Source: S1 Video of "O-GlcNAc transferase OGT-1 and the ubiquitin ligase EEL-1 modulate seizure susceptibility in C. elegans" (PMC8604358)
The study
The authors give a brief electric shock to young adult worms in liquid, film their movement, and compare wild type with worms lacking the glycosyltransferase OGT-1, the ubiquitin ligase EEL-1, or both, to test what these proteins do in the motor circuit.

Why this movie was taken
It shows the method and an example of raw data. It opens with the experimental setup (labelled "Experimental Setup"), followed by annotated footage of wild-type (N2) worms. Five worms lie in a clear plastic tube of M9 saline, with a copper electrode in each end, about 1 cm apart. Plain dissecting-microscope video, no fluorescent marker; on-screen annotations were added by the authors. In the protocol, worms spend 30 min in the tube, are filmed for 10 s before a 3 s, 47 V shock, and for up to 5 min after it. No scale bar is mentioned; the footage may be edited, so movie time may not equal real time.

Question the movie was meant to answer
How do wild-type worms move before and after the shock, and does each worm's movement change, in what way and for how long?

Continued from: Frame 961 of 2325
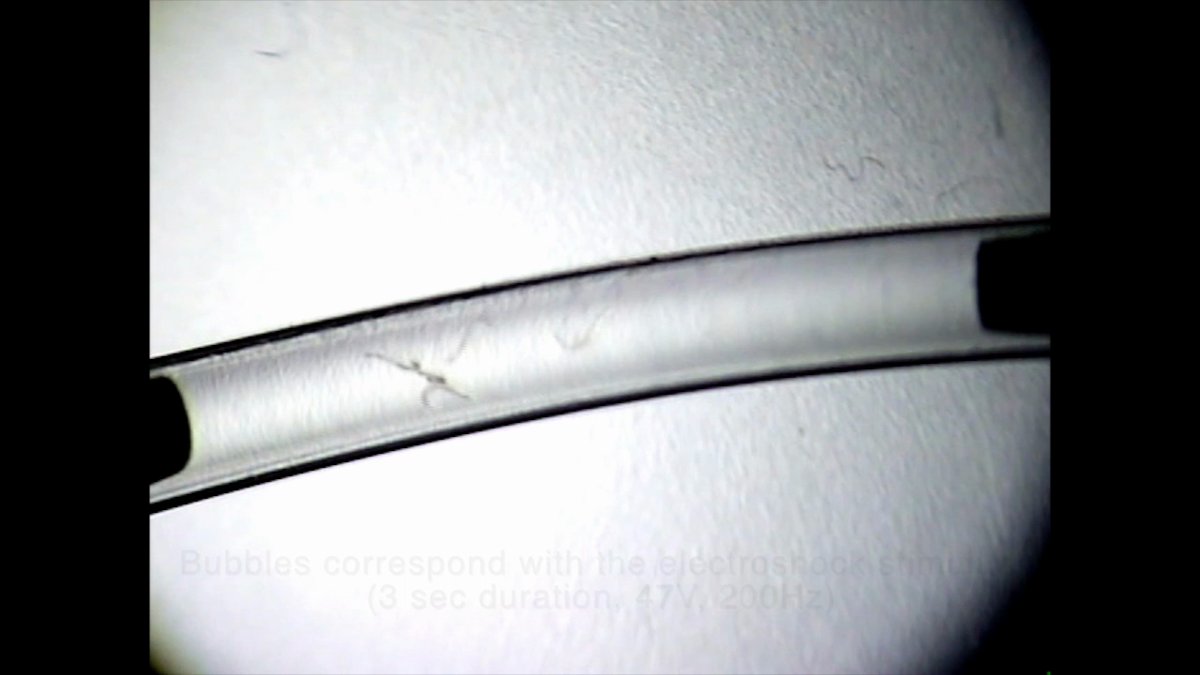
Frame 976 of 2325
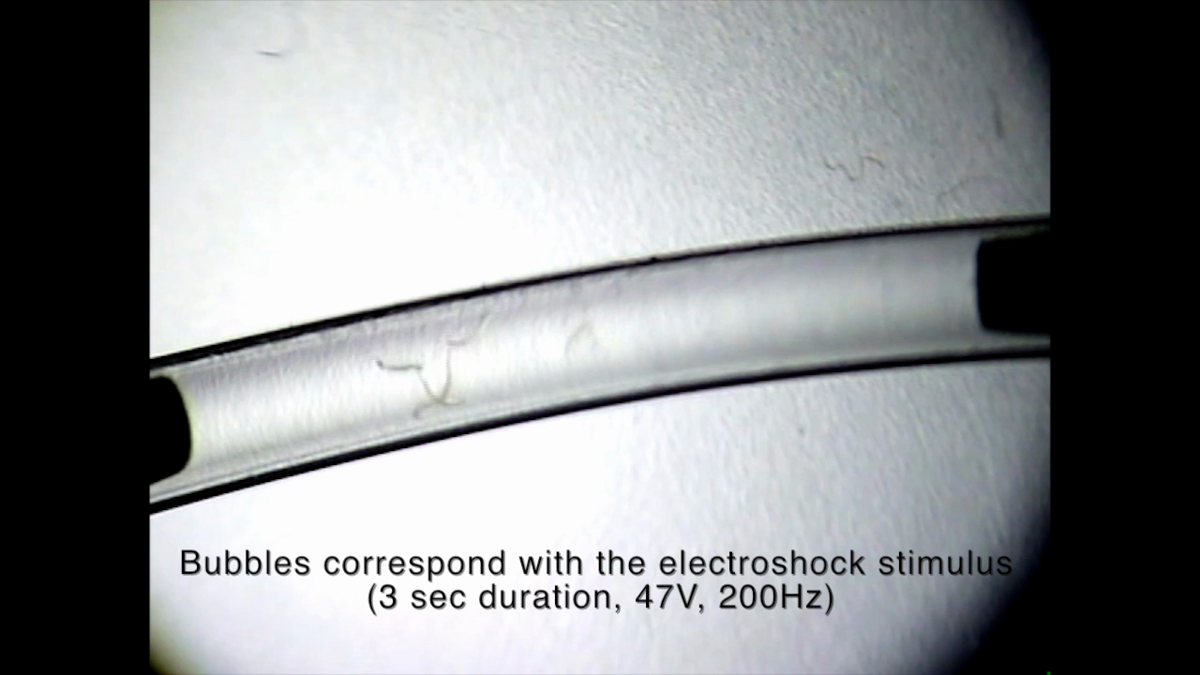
The worms' motor circuit is still running its swimming rhythm. The worm nearest the middle of the tube goes from a U, through a flatter, faintly S-shaped posture, to the opposite arch, in about eight frames. That intermediate makes a true exchange of dorsal and ventral contraction more likely than the body roll I allowed for, because bends that travel along the body should briefly leave its two halves curved opposite ways; the worm is faint, so this is tentative. If the movie plays at about 30 frames per second and in real time, one reversal takes roughly 0.3 s, or nearly four bends per second. That is close to the rate reported for healthy wild-type worms, just over four per second [PMC2729753].

The overlapping worms keep re-forming bends as they cross, while the one nearest the closer electrode stays straighter for most of the interval, then shows a slight bend. The caption announcing the shock is fully visible, but neither electrode shows bubbles, so nothing here can yet be credited to current.

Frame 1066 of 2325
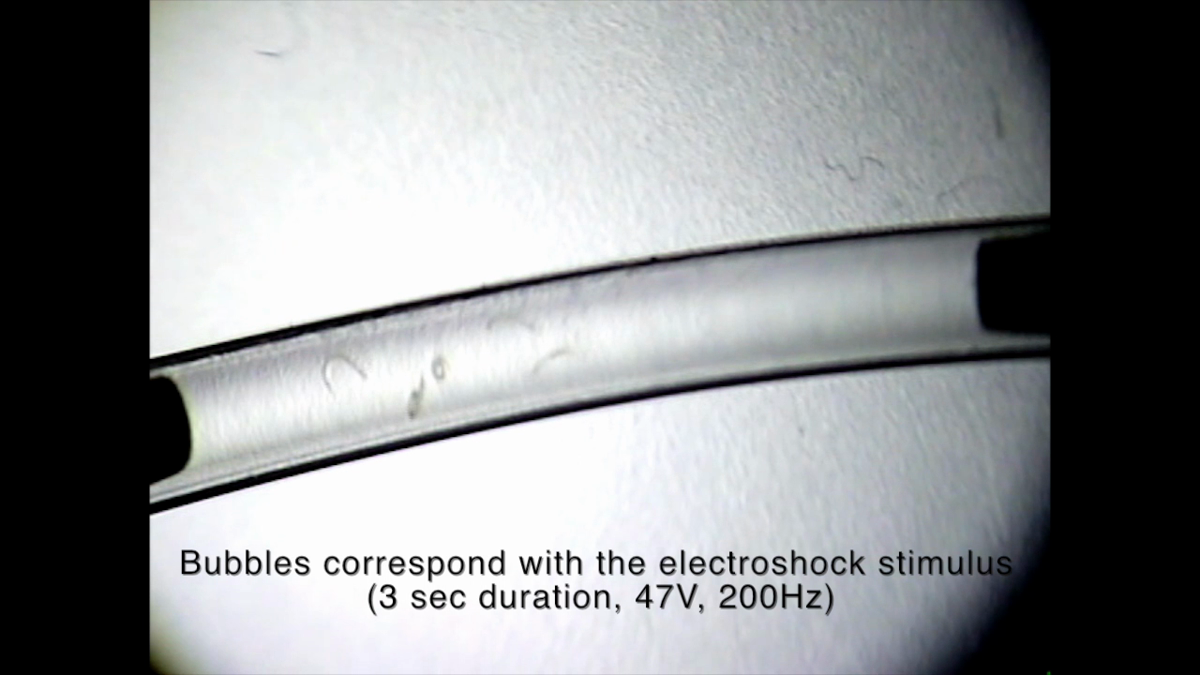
The worms' motor circuit keeps up its swimming rhythm, and this stretch extends the baseline to more of the animals. The worm nearest the closer electrode, the straighter one in my last note, stays nearly straight for some 30 frames more and then swings between a U and an arch about every eight frames. The mid-tube worm keeps the same pace. A full cycle thus takes about 16 frames, near 1.9 per second at 30 frames per second, so the first worm's flatness was a passing phase rather than weak drive.

One of the overlapping pair repeatedly folds into a narrow loop, opens into a rod or arch and folds again. The other winds into a small closed coil by about 1021 and keeps it for more than 40 frames, over two full cycles of its neighbours. It may be holding contraction on one side, or a bending body may be seen end-on. Both electrodes remain free of bubbles, so even a held coil occurs without visible evidence of current, and coiling alone should not be taken as a shock response.

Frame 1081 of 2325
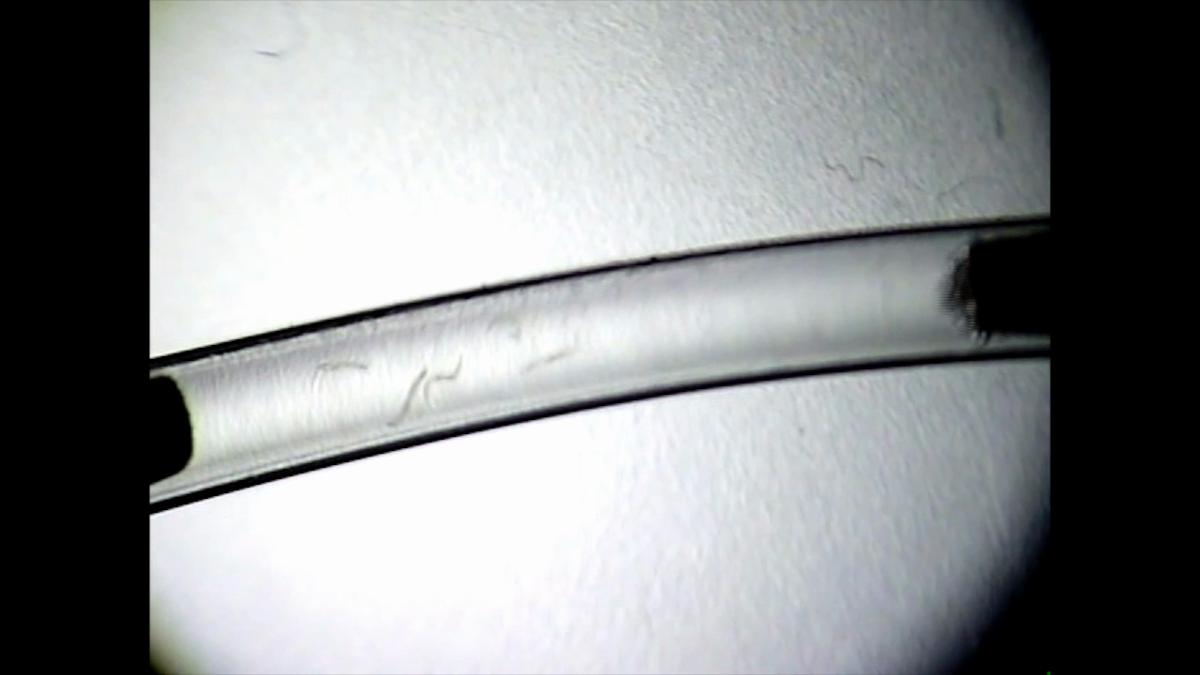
The shock has begun, and the worms' swimming rhythm gives way to held postures. Gas first swells faintly at the far electrode by 1069, then froths clearly by 1076. The other electrode makes none. The gassing one is probably the cathode, making hydrogen while copper dissolves at the anode, so the worms lie nearer the positive side.

One of the overlapping pair opens from its folded loop into a nearly straight rod, and its neighbour uncoils into a kinked, S-like shape. The worm nearest the clean electrode keeps one arch, and the mid-tube worm stays stretched out. By 1077–1081 body outlines overlap by about 65–75% between moments four frames apart, against about 28% while swimming. Current probably drives motor neurons or muscle on both sides together, overriding alternation; the extended bodies favour stiffening over limpness, and in earlier electroshock work worms stiffened and elongated during the pulse train [PMC5036823]. Movement already looks slower just before gas is visible, perhaps because bubbles take time to grow. The hold so far spans little more than one baseline reversal, so a lasting arrest is not yet shown.

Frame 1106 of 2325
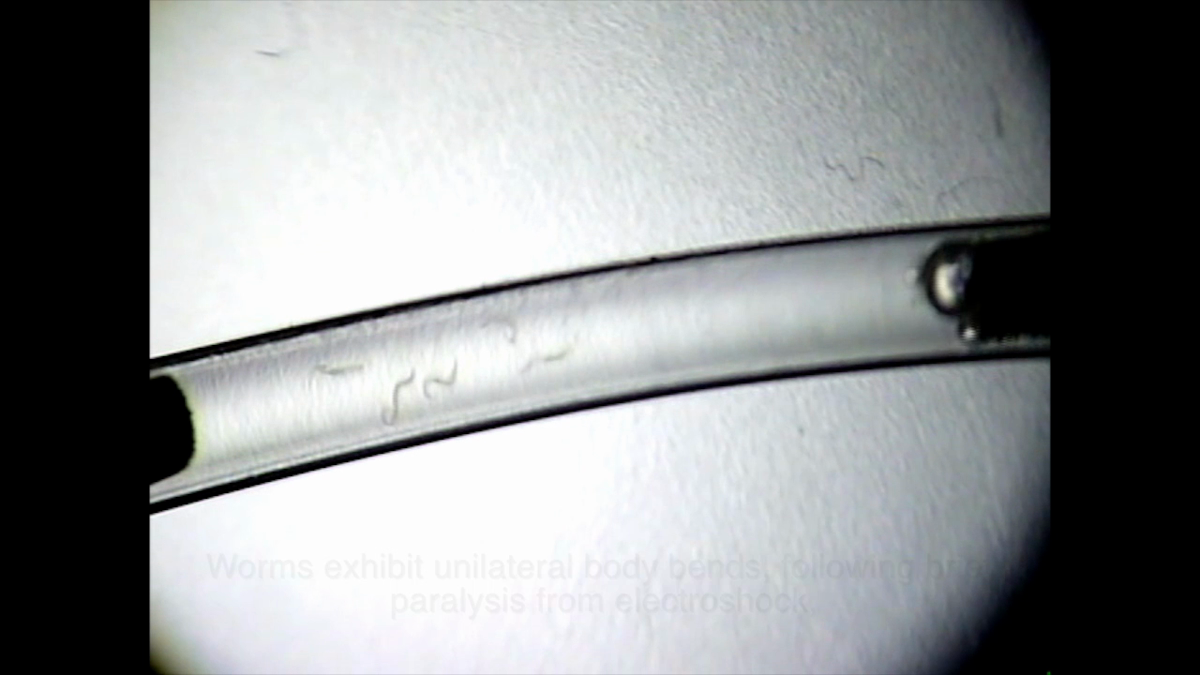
The swimming rhythm has broken down: over 25 frames, enough for about three baseline reversals, no clearly followed worm completes one. Outlines now overlap by about 75% between moments four frames apart, and the worms are stillest near 1097–1101. Bodies only creep: the straight rod in the overlapping pair slowly gains a hook at each end and becomes S-shaped, its neighbour stays sharply kinked, the worm nearest the clean electrode flattens from its arch, and the mid-tube worm barely moves.

Several tight curves in one body differ from the single C of swimming, so neighbouring muscle regions are probably contracted unequally and no longer timed by motor neurons. I leaned toward uniform stiffening from the extended bodies, but the rod's bending weakens that; limp drift would not readily produce such local hooks either.

Gas froth merges into one large bubble by 1102, while fresh small ones still form beside it, so current is probably still flowing and this arrest belongs to the shock itself. The clean electrode's edge has become pitted, as expected if copper dissolves there. The caption fading in describes brief paralysis followed by one-sided bends; the arrest fits the former, while the bends are not yet evident.

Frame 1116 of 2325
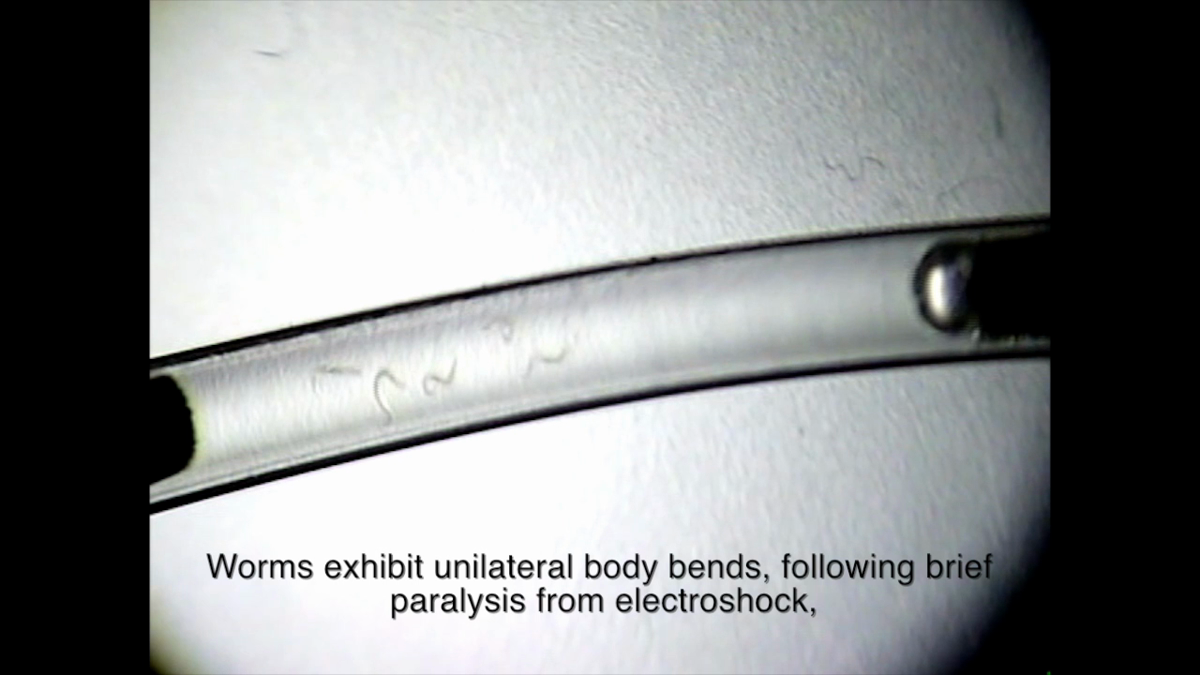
The worms remain without a swimming rhythm, but at least two are not fully paralysed. Over ten frames, a little more than one baseline reversal, the former rod in the overlapping pair opens its upper hook into a broader arch, while the mid-tube worm slowly deepens a shallow curve into a U. Neither swings to the opposite side. The kinked neighbour and the worm nearest the clean electrode barely change, and the faint one by the far wall keeps its hooked shape.

Muscle in the moving worms can evidently still change length locally, without coordinated alternation. The mid-tube bend could be an early one-sided contraction of the kind the caption names, with excitation outweighing relaxation on one side, but slow redistribution of tension or a body roll could look similar.

Gas is still evolving: the large bubble grows and takes in a smaller one. These small movements therefore probably begin while current is flowing, as if its hold on muscle is already incomplete. At 30 frames per second in real time, a 3 s shock would span about 90 frames and still be running, about 47 frames after first gas; recovery therefore cannot yet be timed.

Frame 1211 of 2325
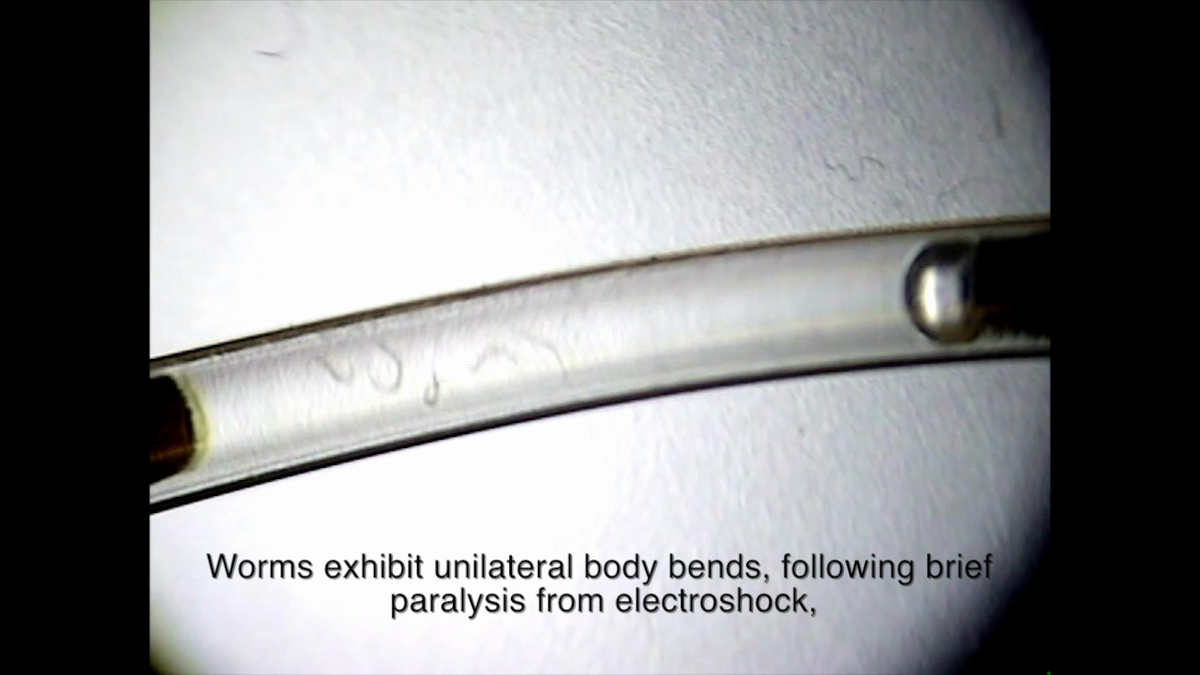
The worms come out of the arrest as the current appears to end. Gas stops evolving by about 1131, and between 1121 and 1133 the worm nearest the clean electrode curls from flat into a loop, while the kinked worm next to the former rod straightens. Paralysis thus lasts about 60 frames, roughly 2 s at 30 frames per second, nearly the same span as the gas, though shorter than the nominal 3 s. Posture carries over smoothly, with no sign of a cut. The match suggests that current itself was holding nerve and muscle out of pattern.

Rhythm returns unevenly. The former rod swings between U and arch from about 1160, at close to its pre-shock pace. The worm nearest the clean electrode keeps bending to one side for over 2 s: a closed loop to about 1153, an arch, then a tight hook to 1201. Before the shock it reversed every eight frames. That fits the caption's unilateral bends, with excitation probably outrunning GABAergic relaxation of the same muscle. Tight coils also occurred at baseline, so a single held coil is weaker evidence than this loss of reversal in a worm that had been alternating.

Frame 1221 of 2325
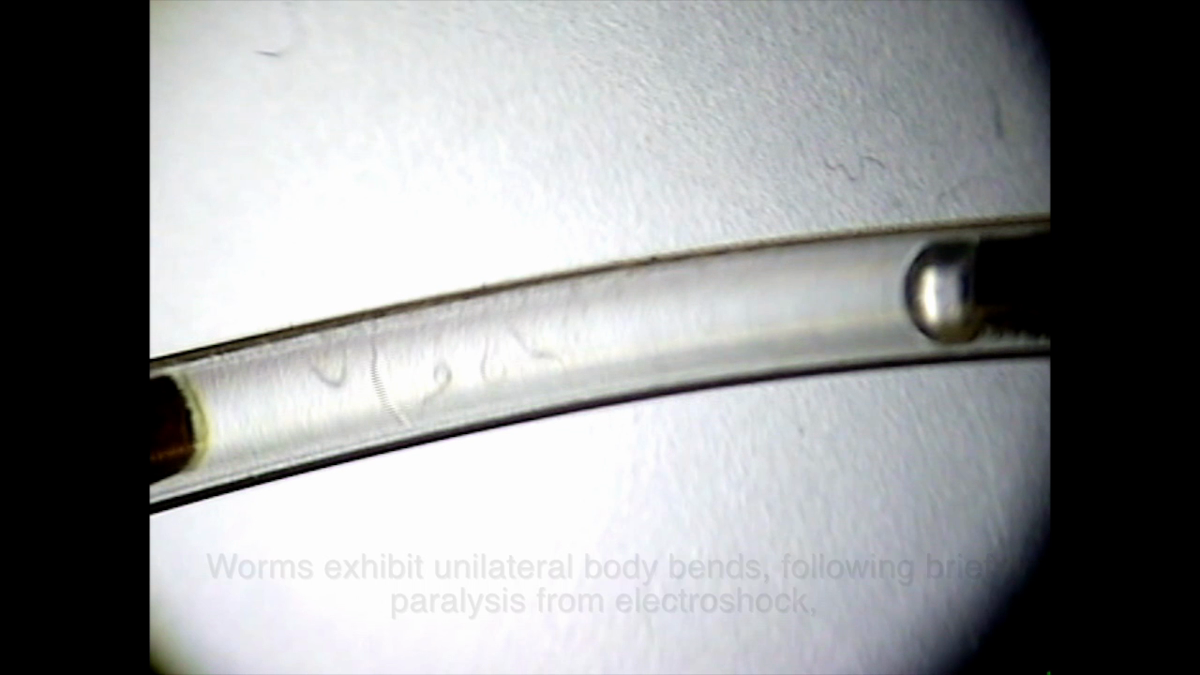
The worms' motor circuit is active again but uneven, with swimming-like reversals in some animals and held bends in others. The second worm from the clean electrode goes from an open C to a rod, bows shallowly one way by 1216, then shallowly the other way by 1221. Dorsal and ventral muscle are therefore probably taking turns again, although a body roll could mimic one such flip. Its neighbour shifts a tight hook from one end of the body to the other.

The worm nearest the clean electrode holds a U throughout. This bends it to the side opposite the loop and hook it kept until about 1201, so it can now reverse, but far more slowly than at baseline, when each side lasted about eight frames. The farthest worm holds a kinked S from 1213 on. Both fit excitation not yet matched by GABAergic relaxation, though ten frames is only a little more than one baseline reversal.

The fourth worm goes from arch to U within four frames or fewer. Swimming worms did this as quickly before the shock, so fast muscle exchange is possible again in at least part of the group.

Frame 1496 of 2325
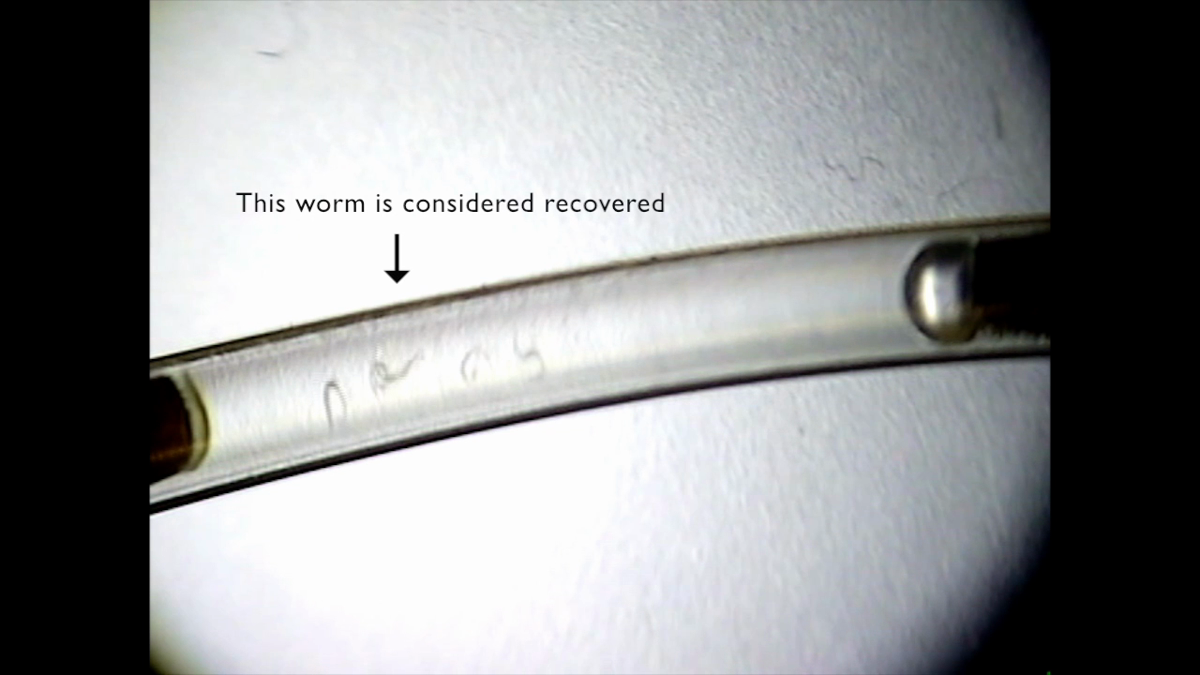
The worms' motor circuits are regaining coordinated swimming one animal at a time. The authors score the two worms nearest the clean electrode as recovered from about 1285, and a third, next in line, from about 1489. By then the nearest worm is again swinging between U and arch, at roughly 25 frames per cycle.

The third shows the transition most clearly. It holds a closed ring for about 25 frames, opens briefly, then keeps a hook or loop until about 1369. From about 1405 it alternates arch and U every 10–12 frames, slower than the baseline eight, well before the authors mark it. Prolonged one-sided contraction thus gives way to alternation, probably as GABAergic relaxation catches up. The two farthest worms still hold bends: one a small C for about 60 frames, the other a ring for about 80.

The gas bubble stays the same size, so the current is almost certainly off. Recovery at different times well after it points to slower resetting of synapses or circuit activity rather than passive membrane repolarization. The stagger among same-genotype worms may reflect orientation during the shock or chance.

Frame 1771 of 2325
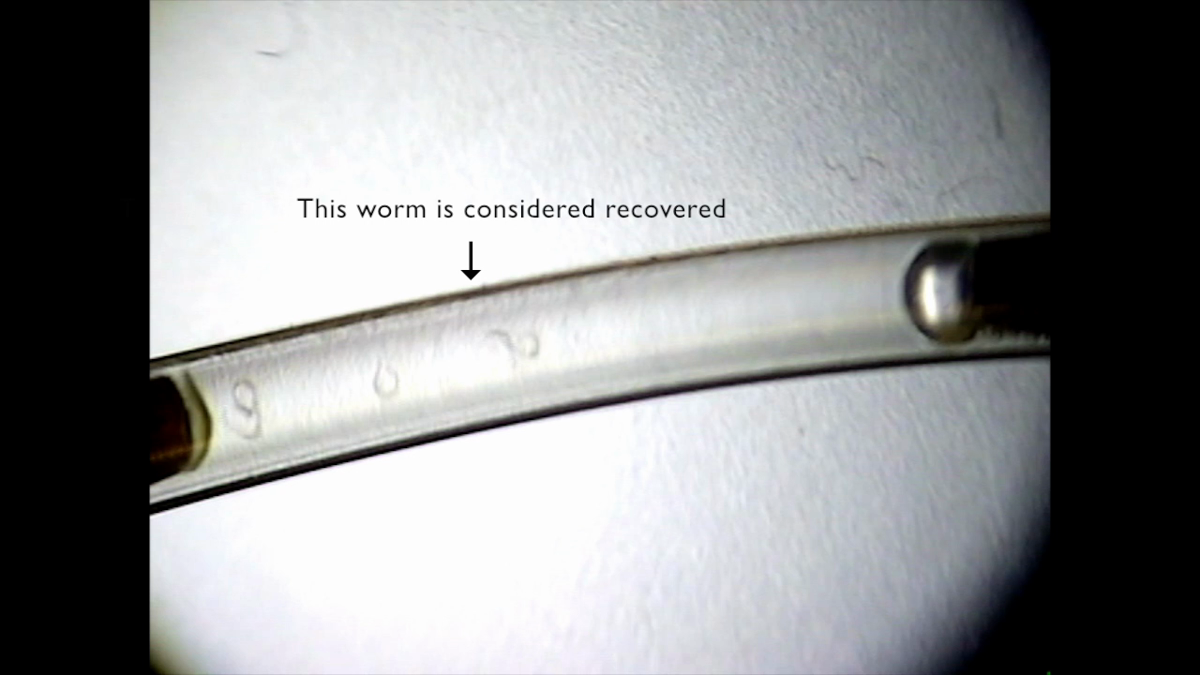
A fourth worm's motor circuit has regained coordinated swimming by the authors' scoring, marked from about 1717, leaving only the farthest unscored. The fourth worm keeps a small C or ring from about 1537 to 1629, roughly 3 s at 30 frames per second, then opens into U and S postures. By 1689–1729 it exchanges U and arch within about a dozen frames. That is probably GABAergic relaxation once more offsetting contraction on the opposite side.

The worm now third in line, already scored or swapped with the scored second worm after they tangled, closes into a ring by 1725 and keeps it for about 45 frames. Recovered worms can therefore still hold one-sided coils, as one did before the shock, so what matters is whether the bend reverses. One of the recovered worms nearer the clean electrode beats at about 16 frames per cycle, the baseline pace.

The two recovered worms shift close to the clean electrode with the current presumably off, so swimming or drift explains this better than electrotaxis. Recovery has so far followed distance from that electrode, but one tube of five cannot separate a positional effect from chance. The fifth worm goes through held loops, open curves and rings, so its muscle is active without a recovery mark.

